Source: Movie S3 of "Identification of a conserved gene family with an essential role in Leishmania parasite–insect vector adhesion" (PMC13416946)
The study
Leishmania mexicana is a single-celled flagellated parasite. In the sand fly it takes several forms, including free-swimming promastigotes and haptomonads, which attach by the flagellum to the stomodeal valve of the gut. The authors look for proteins of the attached flagellum and test one candidate, KIAP4, by deleting its gene.

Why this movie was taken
Female Lutzomyia longipalpis were fed blood containing L. mexicana KIAP4 null mutant promastigotes and kept at 26 °C. The movie is a real-time observation of the dissected thoracic midgut on day 9 after the blood meal. Companion movies show the parental line (S2) and a line with KIAP4 added back (S4). It is a single transmitted-light view with no fluorescence shown; the mutant also carries a flagellar membrane marker (SMP1::mCherry), not visible here. There are no labels, clock or scale bar in the supplied frames; frame interval, duration and scale are not stated.

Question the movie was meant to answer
Where are the mutant parasites in the dissected thoracic midgut at this late stage of infection, and what are they doing?

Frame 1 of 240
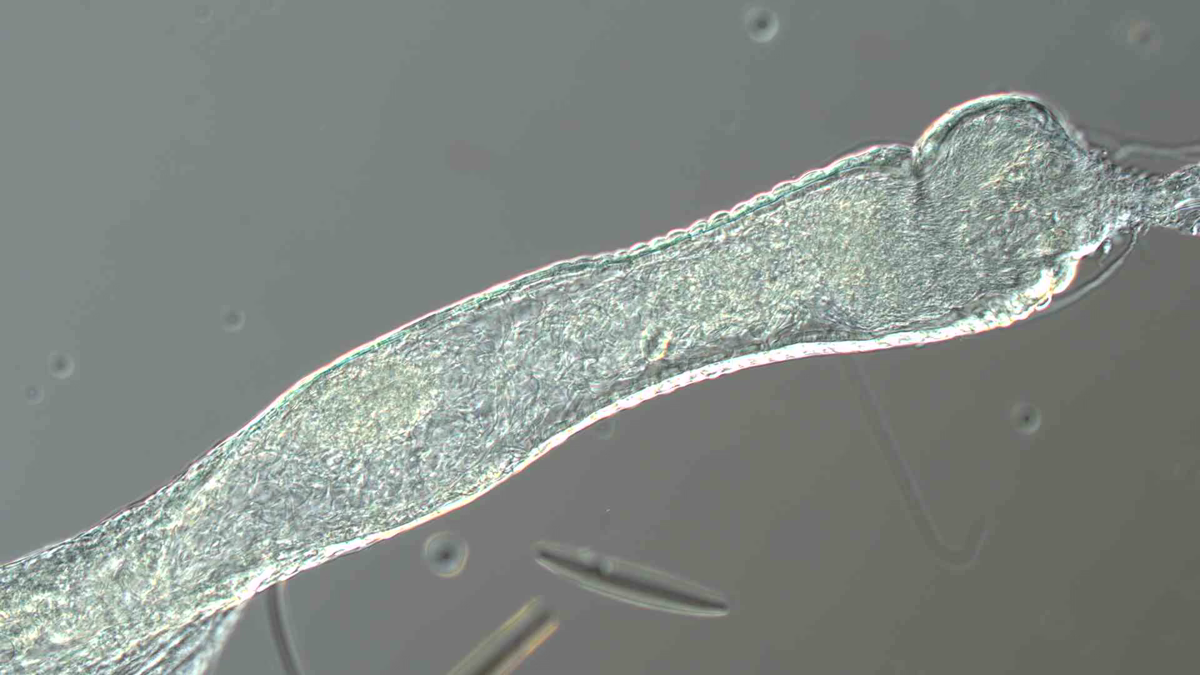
The tube is the thoracic midgut of a female sand fly, running from the abdominal midgut to a swollen anterior end, probably the cardia, where the narrow foregut enters through the stomodeal valve. A thin epithelium sheathed in muscle encloses the lumen, and the scalloped outer wall fits a partly contracted or relaxed muscle coat.

In known Leishmania infections, promastigotes escape the digested blood meal, migrate forward and multiply. Some become haptomonads, whose shortened, remodelled flagella anchor to the valve's cuticular lining, while free forms, including infective metacyclics, collect around them, often in a secreted gel. The experiment asks what happens when the parasites lack KIAP4, a candidate protein of the attached flagellum.

By day 9 the mutants appear to have colonised this gut heavily: a dense, fine-grained texture of slender bodies packs the lumen from the posterior end into the anterior swelling. Near the constriction, many seem to lie parallel, perhaps because of crowding or flow. Loss of KIAP4 therefore has not prevented survival or forward spread, as far as this single gut shows. One still frame cannot reveal who is swimming, and the valve surface is too obscured to tell whether any cells are attached.

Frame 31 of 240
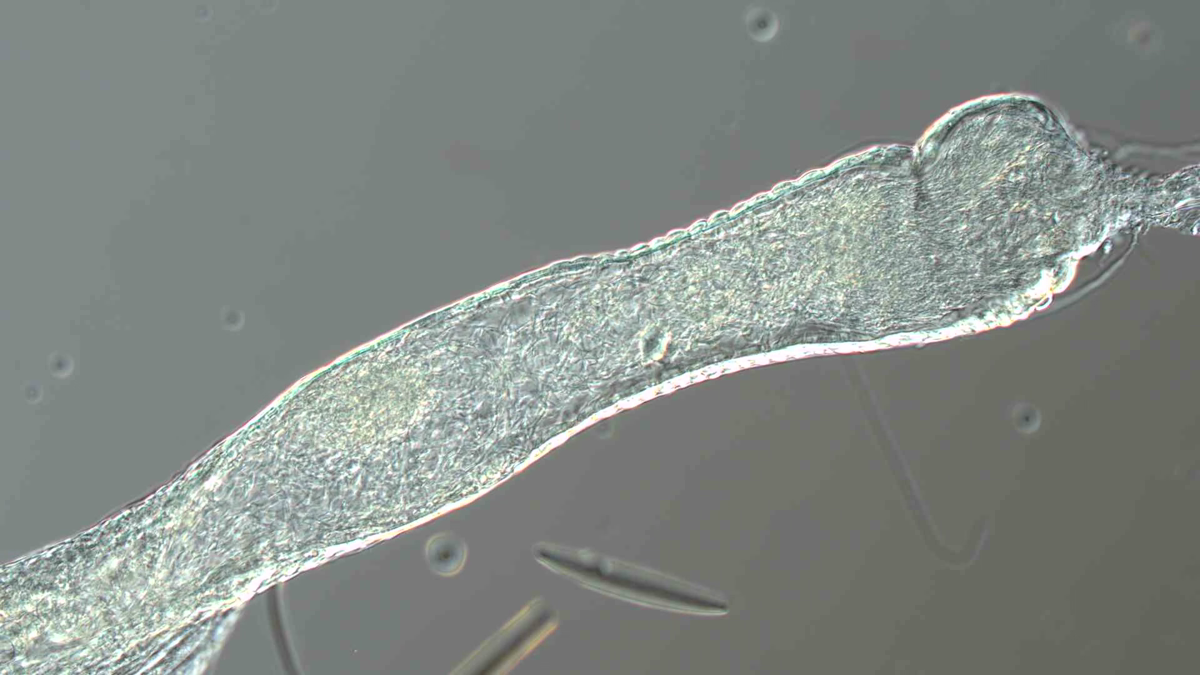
The mutant parasites are alive and moving: slender bodies in the lumen change their fine arrangement from frame to frame, while objects outside the gut stay put. In *Leishmania* promastigotes a symmetric wave from flagellar tip to base drives forward swimming [PMC7595685], so beating flagella probably do this stirring. It is strongest in mid-gut, behind the constriction and beside the walls. The anterior part of the swelling hardly changes, so its streaks could be still parasites or gut tissue.

The crowd also creeps. Behind the constriction the packed bodies slide together toward the abdominal end, by one to two per cent of the gut's width in this interval, and cells beside the wall there slide about twice as fast. Meanwhile both walls ease outward, widening the tube behind the constriction by just under 1%. No contraction wave passes, so slow relaxation or flattening of the dissected gut probably makes room for this drift, although swimming may add to it. The rounded inclusion stays in place. Losing KIAP4 has not abolished motility; attachment at the valve remains unresolved.

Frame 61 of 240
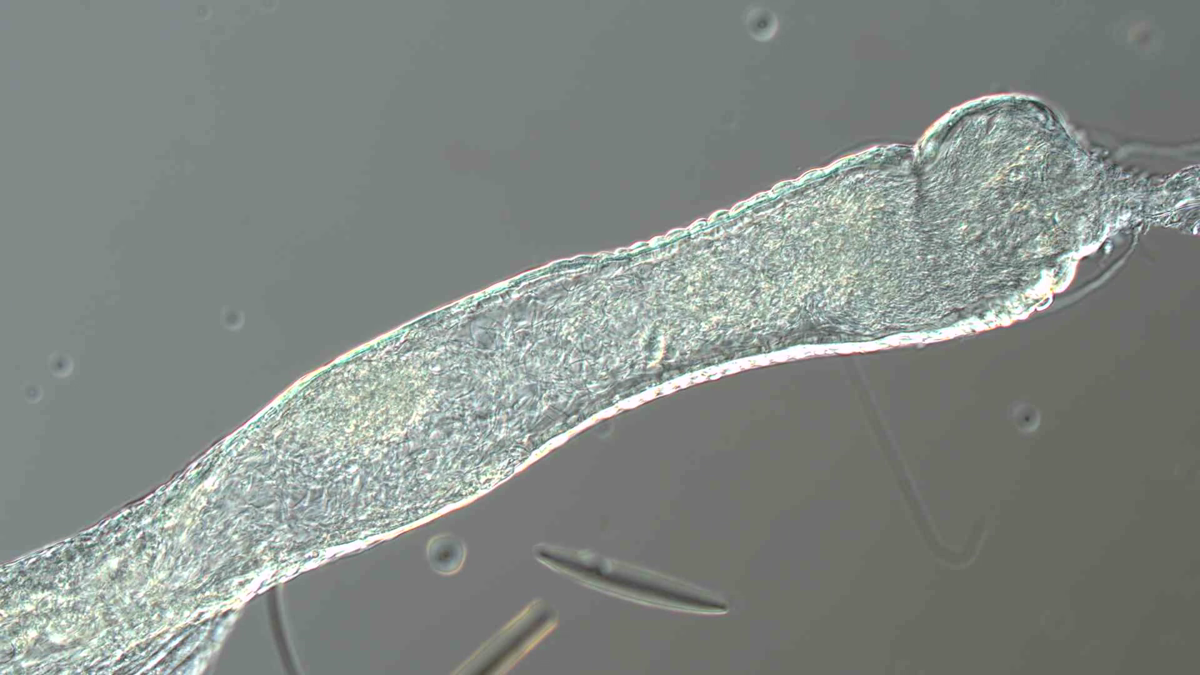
The mutant parasites keep churning, and the crowd behind the constriction goes on creeping toward the abdominal end. The core moves a little more slowly than before and cells beside the wall move at least twice as fast as the core, so the contents are being displaced slowly as well as stirred. The tube behind the constriction widens by roughly another 1%, on both sides and at every level, which does not look like peristalsis. The creep could be contents settling into that extra room, swimming with a shared bias, or both.

The inclusion near the wall keeps its site and nearly its width, with only small changes at its margin. It is therefore not visibly turning. A free bubble should stay round, so its lasting lens-like outline favours a flattened or deformable body, perhaps held by the cells around it or by the wall.

The anterior part of the swelling again changes very little. Motility without KIAP4 in the lumen is clear, but movement there says nothing about anchorage at the valve.

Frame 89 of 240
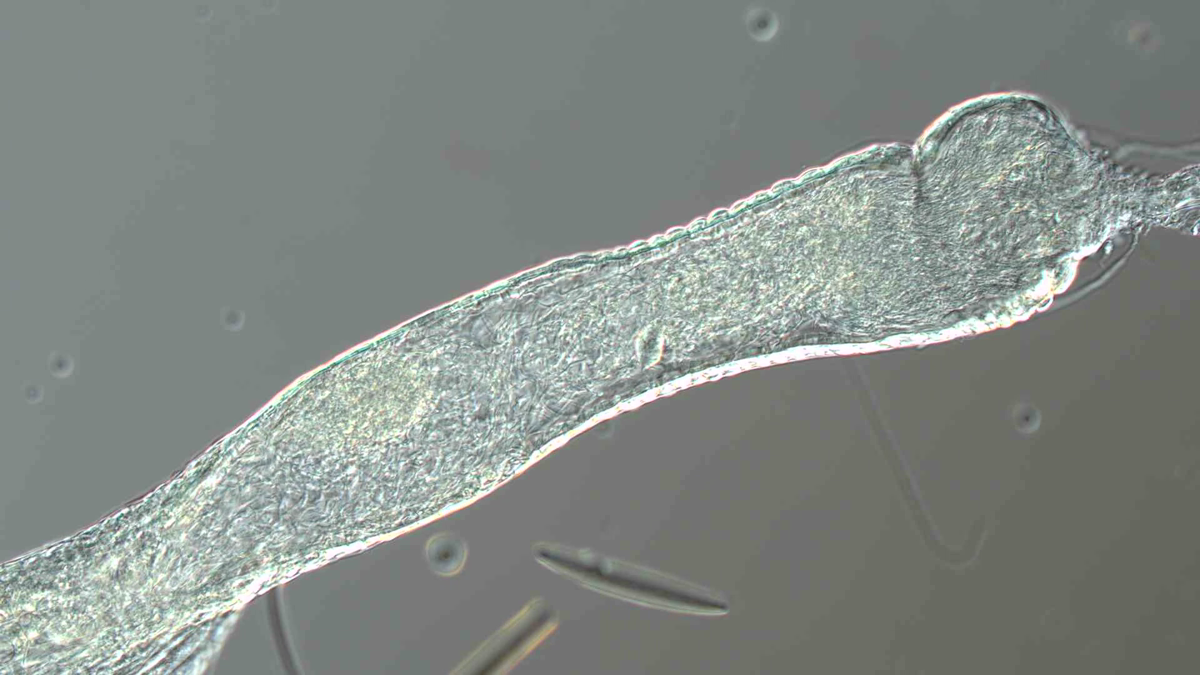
The mutant parasites keep stirring while the whole mid-gut crowd slides slowly toward the abdominal end. The finer-textured patch takes part, though less than the bodies just behind the constriction, and the anterior part of the swelling stays put. Because neighbouring cells slide together across most of the lumen, part of this is probably bulk displacement on top of individual swimming.

The tube behind the constriction widens by a little over 1%, both walls moving apart. The inclusion near the wall shares in the change: it shifts slightly toward the abdominal end, its trailing edge more than its leading edge, so it also broadens. Slow stretching or displacement with its surroundings explains this better than rocking under flagellar pushes.

The patch's cells change their pattern more slowly than the long bodies beside it, so the crowd is regionally organised in activity as well as texture. A gel such as *Leishmania* secretes could damp movement there, but differently shaped cells or another focal depth would look similar. Attachment at the valve remains unresolved.

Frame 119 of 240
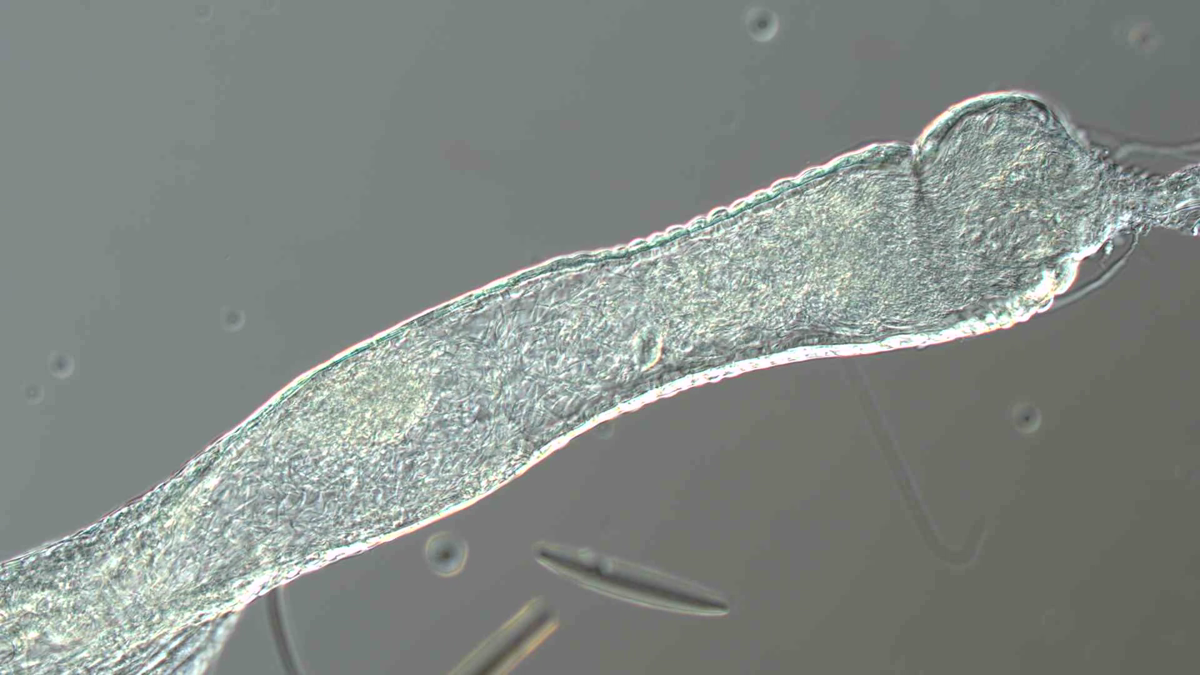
The mutant parasites combine steady local agitation with the slow creep toward the abdominal end, which continues at about its earlier rate behind the constriction. The walls there move apart by about another 1%. With no ring of contraction travelling along the tube, flagellar beating remains the best explanation for the stirring, and slow widening of the dissected gut a likely part of the creep.

The inclusion near the wall moves slightly farther toward the abdominal end and keeps its broadened outline, so its shift is continuing with the contents around it.

Beside the wall near the constriction, slender bodies lie closely along it and also slide along it faster than those in mid-lumen, whose order is much weaker. Elongated cells packed against a surface tend to align with it, and cells moving along the wall would too, so this order needs no flagellar anchorage and is not evidence of haptomonads. Mobile cells in the lumen cannot exclude a small attached population hidden at the valve.

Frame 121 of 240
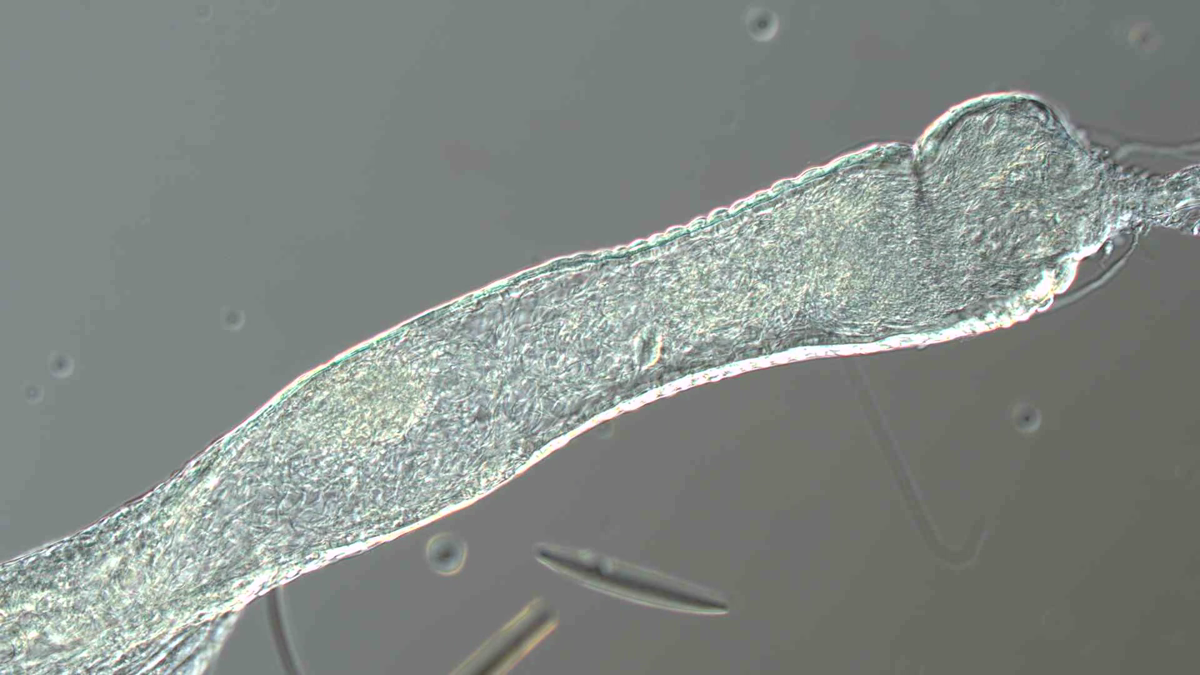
The mutant parasites show no new behaviour over these two frames. Long bodies in mid-lumen shift in fine detail even over so short a step, as expected of cells driven by beating flagella, while the slow creep of the crowd and the widening of the gut are too gradual to show here.

The inclusion near the wall keeps its place and essentially its outline. The slight change in the wall's scalloped edge by the second frame comes with a change at objects outside the gut, so it is the start of a refocus and not muscle shortening. Whether any cells are anchored at the valve remains unresolved.

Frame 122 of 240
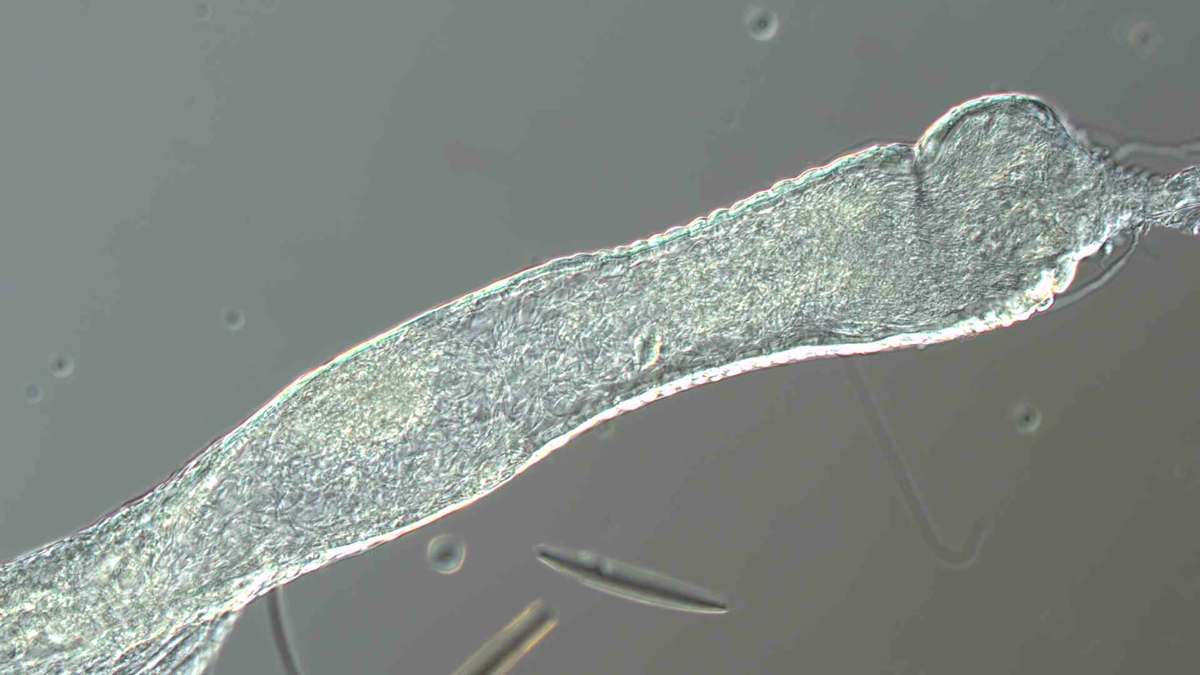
The mutant parasites did nothing measurably new over this single-frame step. The picture nevertheless changes more than in any other step so far, because the focus shifts: the scallops of both walls and the edges of objects outside the gut change together. The inclusion's slightly slimmer outline arrives with that shift, so it reports focal depth and not a push by parasites. The new plane still shows densely packed slender bodies.

The packed texture continues past the constriction into the anterior swelling without an obvious gap, so the fold does not seem to separate two populations, though overlap in depth could hide a partial barrier. Just behind it, some bodies also lie roughly along the gut axis away from the wall, but this order is weak. Crowding into a narrowing passage, or the crowd's slow drift along the axis, could produce it without flagellar anchorage. Attachment at the valve stays unresolved.

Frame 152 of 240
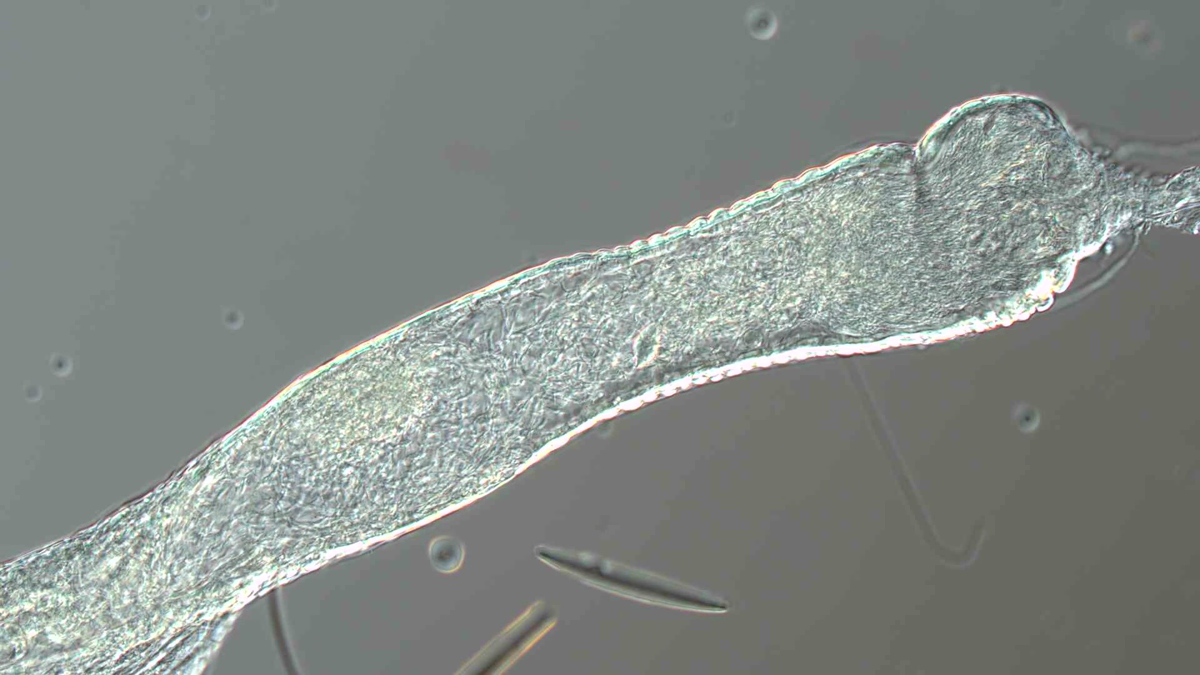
The mutant parasites keep up both kinds of motion. The long bodies between the inclusion and the finer-textured patch redraw their crossings continually, most likely by flagellar beating, while the crowd behind the constriction still creeps toward the abdominal end. That creep is slightly slower than at the start, and cells beside the wall again outpace the core. The patch slides the same way at about half the core's rate, so the regions keep their order along the gut without being stationary.

The tube behind the constriction widens slightly further. No contraction passes along it.

The inclusion stays slim and ends a little more tilted at nearly the same site, without repeated swings in outline. Surrounding cells, gel or contact with the wall could restrain it.

Bodies in the anterior part of the swelling still hardly change. These KIAP4-null cells thus remain mobile in the lumen behind it, but the valve surface is hidden and attachment is not tested.

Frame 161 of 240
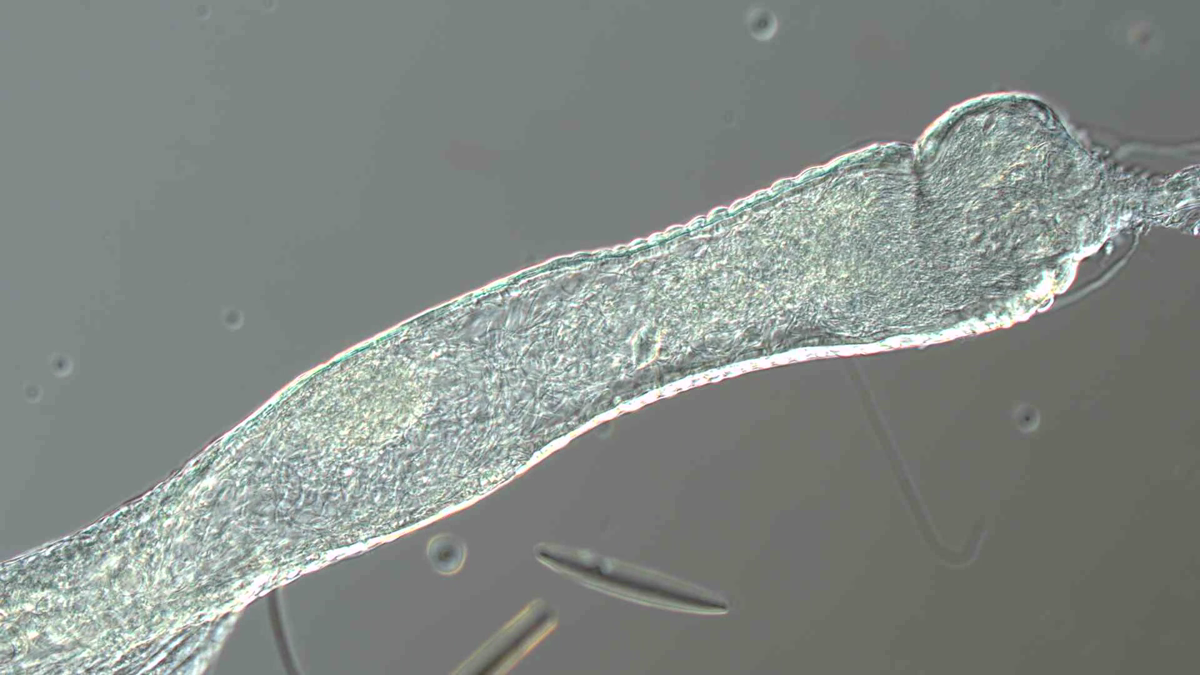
The mutant parasites keep agitating, and the gut muscle still shows no contraction. The wall changes its look late in this interval: the scallops sharpen on one side and smooth out on the other. Free objects outside the gut change their edges at the same moment, so this is a refocus, back toward the plane seen earlier, and not muscle shortening. The slow outward movement of the walls is too small over so few frames to separate from that shift.

At both focal planes slender bodies pack the lumen behind the constriction. This suggests that the mutants fill the gut through some of its depth and are not confined to a thin layer. They still creep slightly toward the abdominal end.

The inclusion broadens back to a two-edged oval exactly as the focus changes, so this outline says nothing about the forces on it. The valve surface is still not resolved, leaving attachment undecided.

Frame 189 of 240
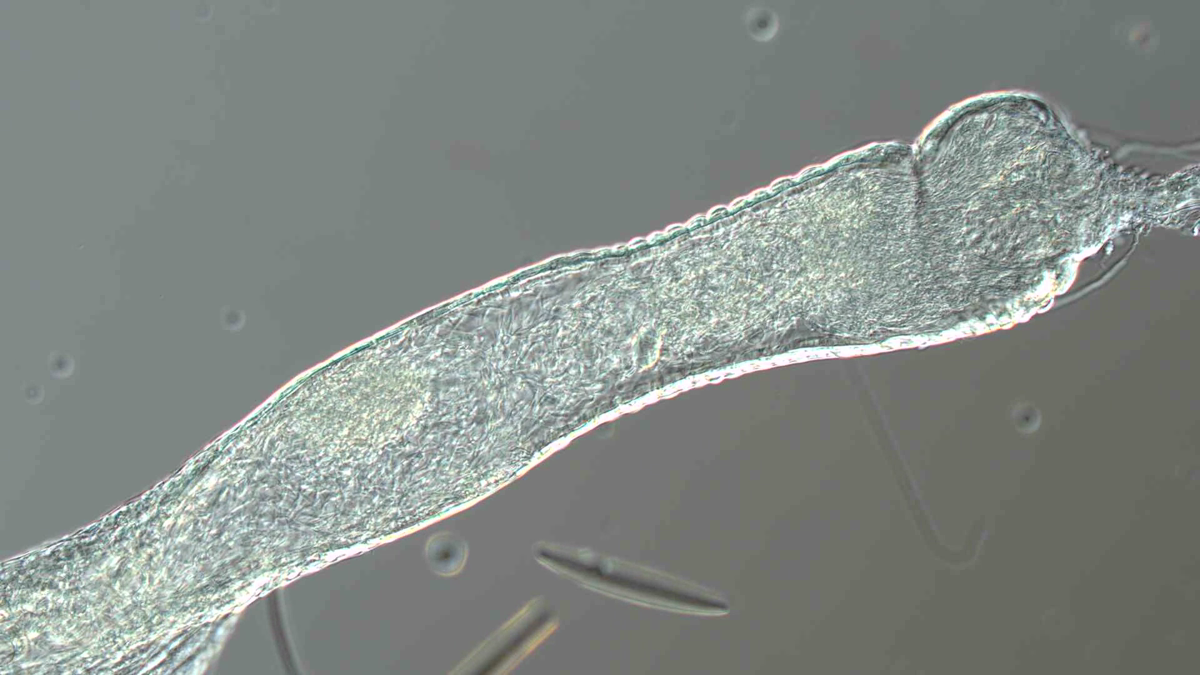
The mutant parasites keep agitating, and the gut stays full while its walls edge farther apart. The long bodies between the finer-textured patch and the inclusion again cross in a new pattern, and the crowd behind the constriction continues its slow slide toward the abdominal end. The inclusion keeps the broader outline it has had since the refocus.

Beside the wall just anterior to the patch, long bodies form a fan of roughly parallel cells angled to the wall, with clear spaces between them. The fan persists, but its members shift every few frames, and this is one of the liveliest parts of the lumen. Crowding therefore does not align cells with the wall along the whole gut. Nectomonads and leptomonads are known to insert their flagella between midgut microvilli, which differs from haptomonad attachment to the valve's cuticle [PMC3533922]. The constant reshuffling argues against firmly held cells, though tethered cells that sway could look alike, and I cannot see flagella here. Attachment at the valve remains unresolved.

